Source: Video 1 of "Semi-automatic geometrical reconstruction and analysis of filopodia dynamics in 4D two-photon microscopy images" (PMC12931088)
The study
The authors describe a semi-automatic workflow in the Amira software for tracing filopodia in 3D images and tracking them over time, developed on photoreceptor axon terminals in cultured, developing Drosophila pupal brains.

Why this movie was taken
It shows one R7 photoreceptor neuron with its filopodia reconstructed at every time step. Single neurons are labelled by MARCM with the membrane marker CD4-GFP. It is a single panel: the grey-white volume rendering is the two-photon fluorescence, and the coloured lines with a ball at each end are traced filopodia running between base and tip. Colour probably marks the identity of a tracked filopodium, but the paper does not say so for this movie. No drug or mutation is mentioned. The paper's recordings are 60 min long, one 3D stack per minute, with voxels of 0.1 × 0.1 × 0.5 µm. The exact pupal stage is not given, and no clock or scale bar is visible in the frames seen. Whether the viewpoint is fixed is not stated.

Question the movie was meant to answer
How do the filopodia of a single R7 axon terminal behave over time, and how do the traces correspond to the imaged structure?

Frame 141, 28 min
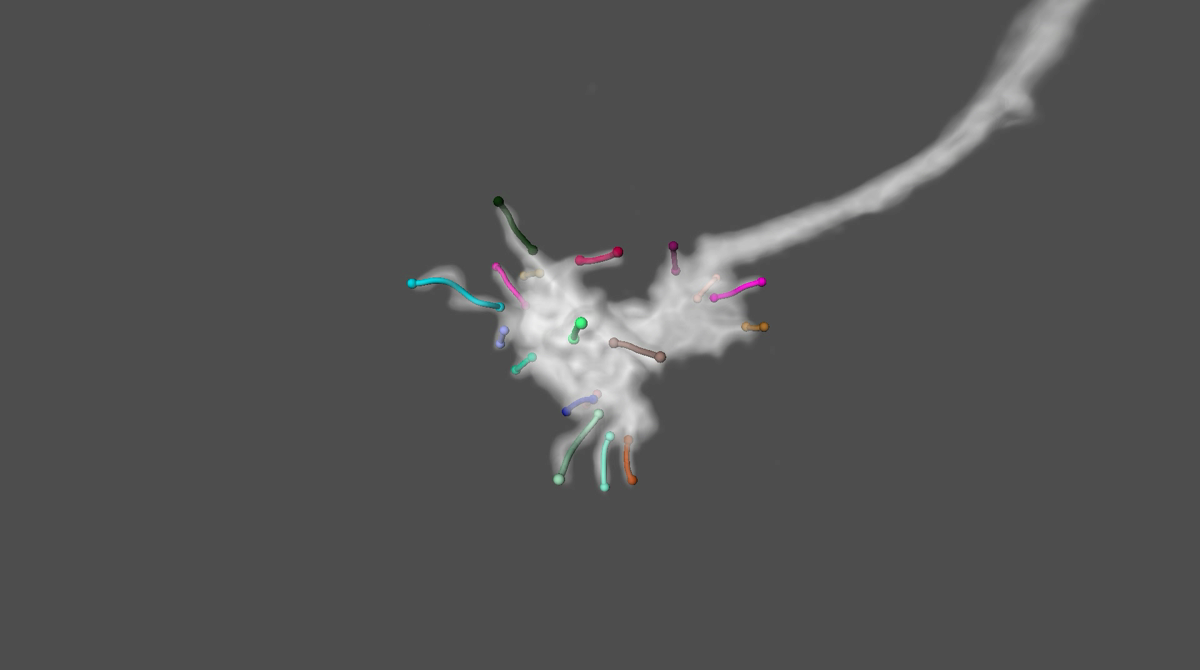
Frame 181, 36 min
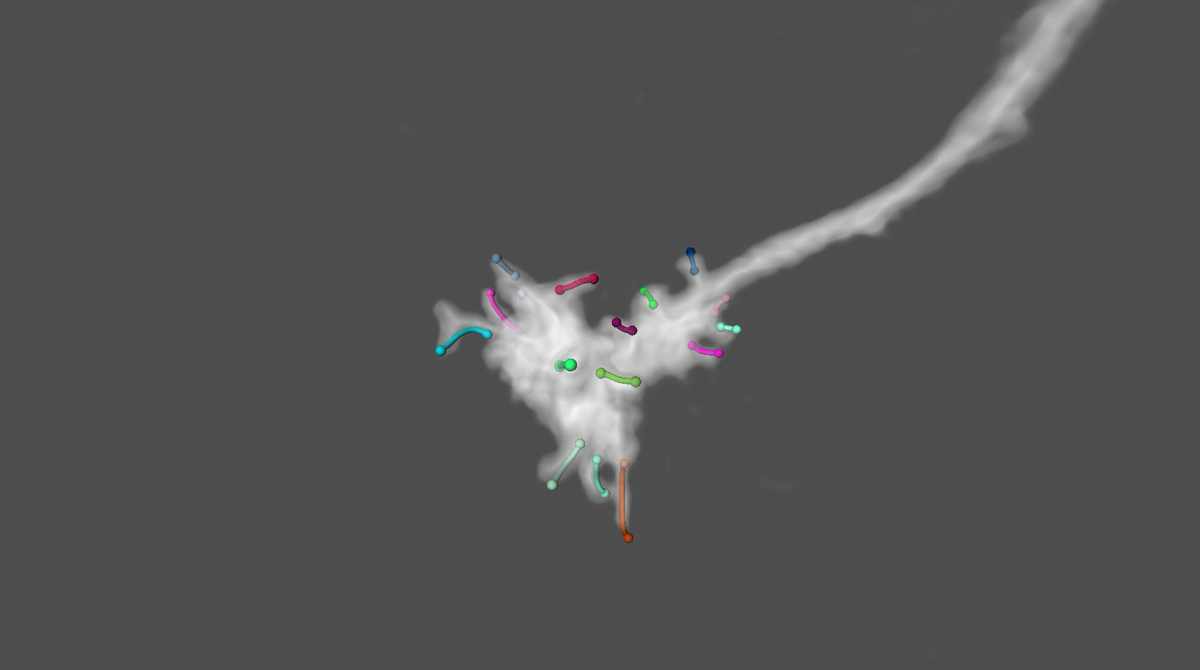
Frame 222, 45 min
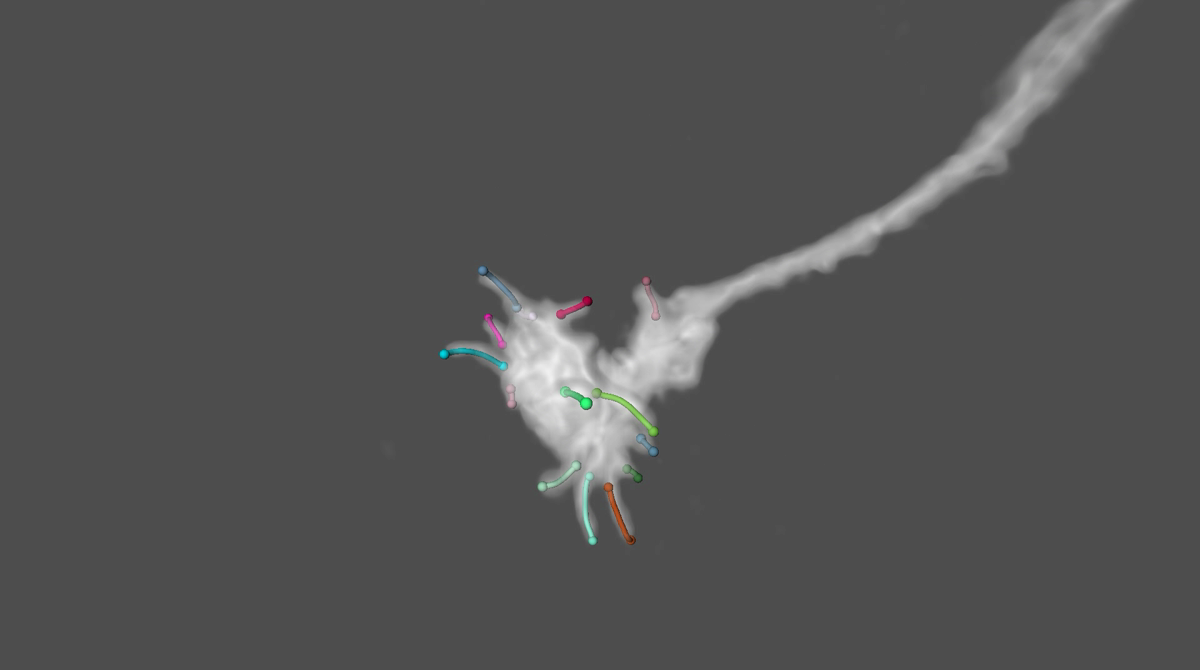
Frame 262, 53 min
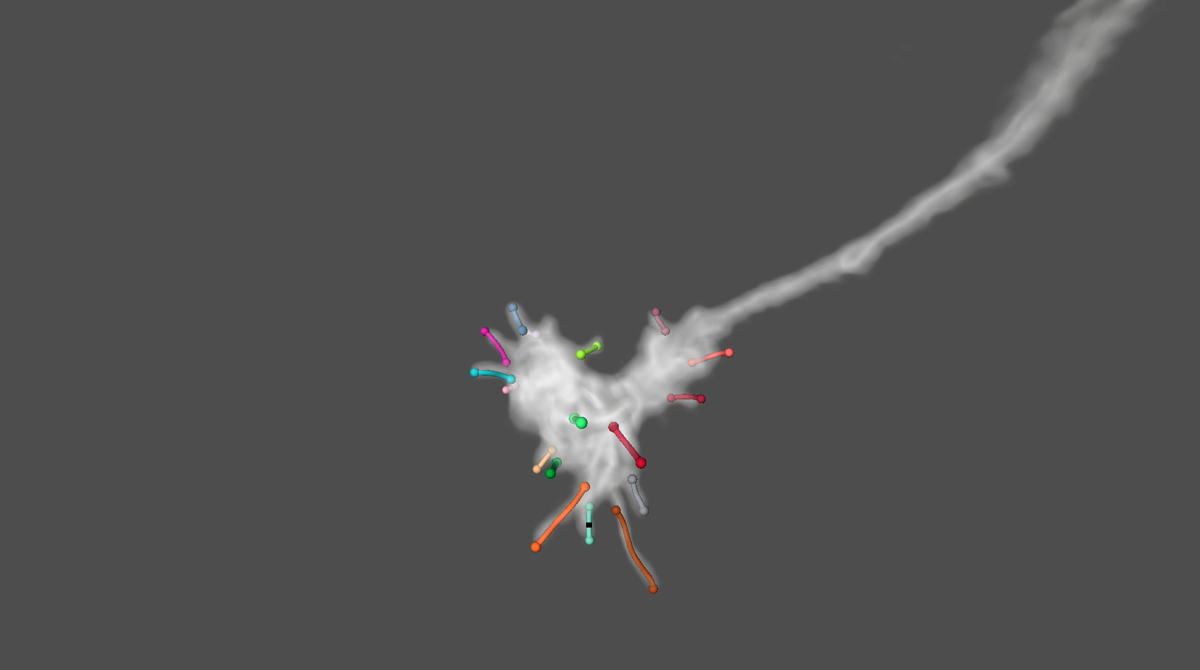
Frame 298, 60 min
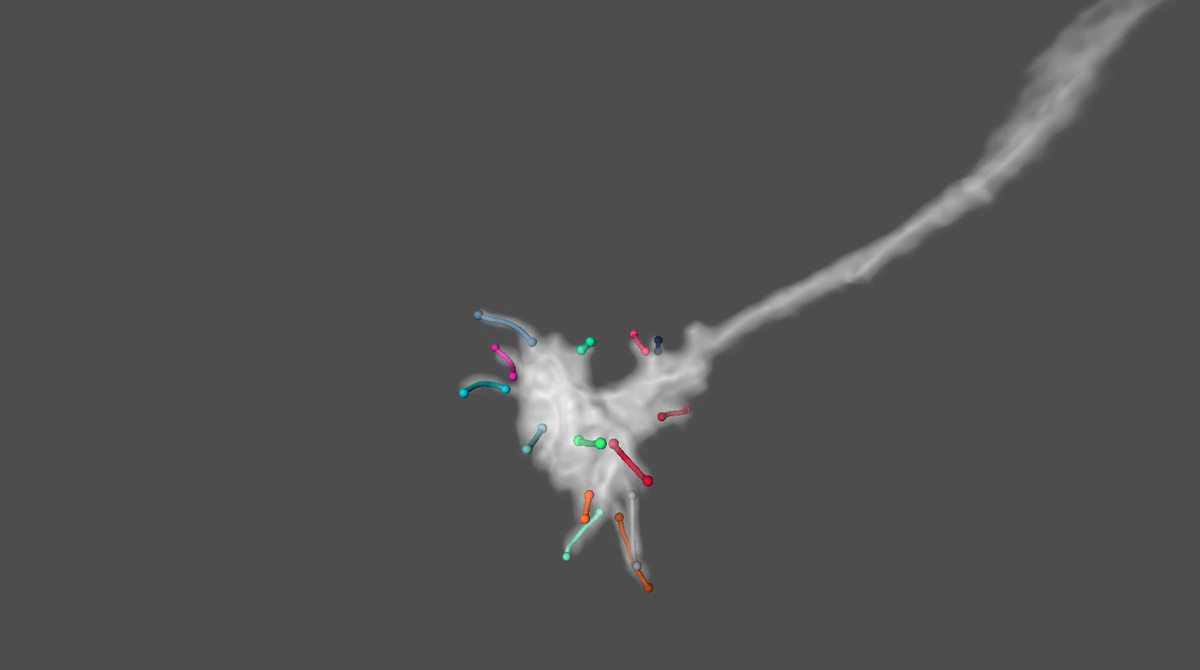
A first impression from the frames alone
A near-simultaneous dip in filopodial length across the terminal at about 49-50 min, followed by mixed regrowth. Seen: between 48 and 50 min the traces at the top corner, notch-facing edge, farthest side, between the parts, on the body's face and on the smaller part near the shaft all become shorter in projection. The last shrinks almost to a dot. The longest bottom filopodium also has its minimum at about 49 min and then nearly doubles. Trace identity changes at the filopodium between the parts and at the outer bottom filopodium at about the same time, and new short traces appear. The notes explained this period by local actin control, with opposite fates among neighbours. Inference: filopodia pointing up, sideways and down shorten together, so one simple tilt does not readily explain it. A brief cell-wide signal, such as a calcium rise, a contraction or a change in membrane tension, could briefly favour retraction, after which filopodia recover according to local conditions. A degraded or shifted stack, or a change in tracing at one time point, is a serious alternative, because the terminal also shifts slightly in the view.

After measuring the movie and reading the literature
Many filopodia short at once, synchrony unproven
In one fly photoreceptor terminal, 7 of 10 followed filopodia looked shorter from one minute to the next (about minute 48) and total length dipped, but whether this is more than overlapping independent movements cannot be settled from one flat view of one cell.

Two tests that would decide this cannot be run: 3D length of each filopodium per minute, and the same measure in neighbouring terminals. There is one movie, one cell and one event, seen in projection.

A fly R7 axon terminal carries about a dozen filopodia that grow and shrink each minute. The first reader saw a terminal-wide dip at about 48-50 min and proposed a brief cell-wide signal.

The dip is in the pictures. Total traced length falls from 664 px at image 45 to 400 px at image 48, the lowest of 60 images, then recovers to 676 at image 50. From image 47 to 48, automatic tracking has 8 of 9 filopodia shortening; after correcting one mis-tracked and one missed trace by eye it is 7 of 10. One of the seven points at the viewer. The near-shaft filopodium had not shortened at that step. Minima are staggered, the between-parts loss includes an ID change, and recovery is mixed (7 of 11 longer, 4 shorter). Rendered fluorescence retreats with the traces.

Is it more than chance? The tests disagree. Against chance: the raw count test gives global p 0.0007-0.03 at 10-20% thresholds, pointwise tests give 0.001-0.005, and among images compared only this one has both traces and outline low. For chance: the corrected count test gives 0.047-0.36 at those thresholds and 0.46-0.81 without the viewer-facing filopodium; mean-change tests give 0.62-0.65; circular shifts give 0.08-0.24; synchrony across the hour is absent (p 0.37). The mean-change test finds artificial shortenings of 40% always, 30% usually and 15% never, so a weak effect could escape it.

Brightness and sharpness are steady, and filopodium bases do not contract from image 45 to 48. At images 48-49 the terminal jumps about 10 px and compresses along one axis, so foreshortening may contribute.

My best reading is overlap of independent movements (about 55%), then motion or tracing (22%), then a weak shared signal (20%). No calcium, tension or contraction was measured, so the proposed cause is untested.

The passages I read in the source paper describe this video only as a fully reconstructed R7 cell; its figures were not available. The nearest paper opened, on the same cell and imaging, reports stochastic dynamics in more than 90% of filopodia. What remains new is only an open question: whether filopodia of one terminal sometimes retract together.

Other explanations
1. Motion, viewing angle or tracing as the main cause: about 22%. FOR: projection only; face filopodium turns end-on; about 10 px jump and one-axis compression at t=48-49; two long traces change ID; tips and bases are proofread by hand. AGAINST: bases do not contract from t=45 to t=48; rendered fluorescence retreats with the tips; filopodia pointing left, up and down all shorten. 
2. Dim or blurred stack: about 3%. AGAINST: constant brightness and sharpness; decline spans 3-4 images. 
3. A weak terminal-wide signal (calcium, contraction, tension): about 20%. FOR: 7 of 10 filopodia on the main body and its edges; raw count test; joint fall of outline and traces. AGAINST: result depends on threshold and on two track corrections; the near-shaft filopodium had not shortened at t=48, so the smaller part is not shown to join in at that step; new growth at once; no clear body contraction (area 27,465 at t=44, 26,807 at t=48); no reporter.

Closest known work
Nearest, opened (keyword passages): PMC4728134, same lab, R7 terminals, 1-min imaging for 1 h. More than 90% of filopodia are transient with continuous, stochastic extension and retraction. Same: cell, assay and the behaviour that best explains the dip. Differs/left as new: the passages read do not test whether filopodia of one terminal shorten together; that question stays open. 
PMC7067798 (opened by keyword): R7 filopodial kinetics and stochastic models; no synchrony in the passages found. 
PMC5741660 (opened by keyword): actin waves transiently pull back the whole growth cone by 15-20 micrometres in cultured hippocampal neurites, lost on myosin II inhibition; a possible mechanism, but no wave is shown here. 
PMC7933413 (opened by keyword): synchronous filopodia retraction in granulosa cells over 4-8 h; different cell and time scale. 
PMC4713067 (not opened; abstract): drug-induced transient lamellipodial retraction.

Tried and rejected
Signal drop or blur at t=48 (not seen). Uniform shrinkage of the view (bases do not contract t=45>48). Trace-only artefact (outline dips too). My earlier argument that equal outline dips at t=7 and t=20 make this one ordinary: rejected, since traces did not dip at t=7 and barely at t=20. The raw count result as proof of synchrony: not kept, because one counted trace was mis-tracked and one unchanged trace was missed; these corrections were made only at that step, which is itself uneven, so neither version is final. Thresholds were chosen after seeing the event.

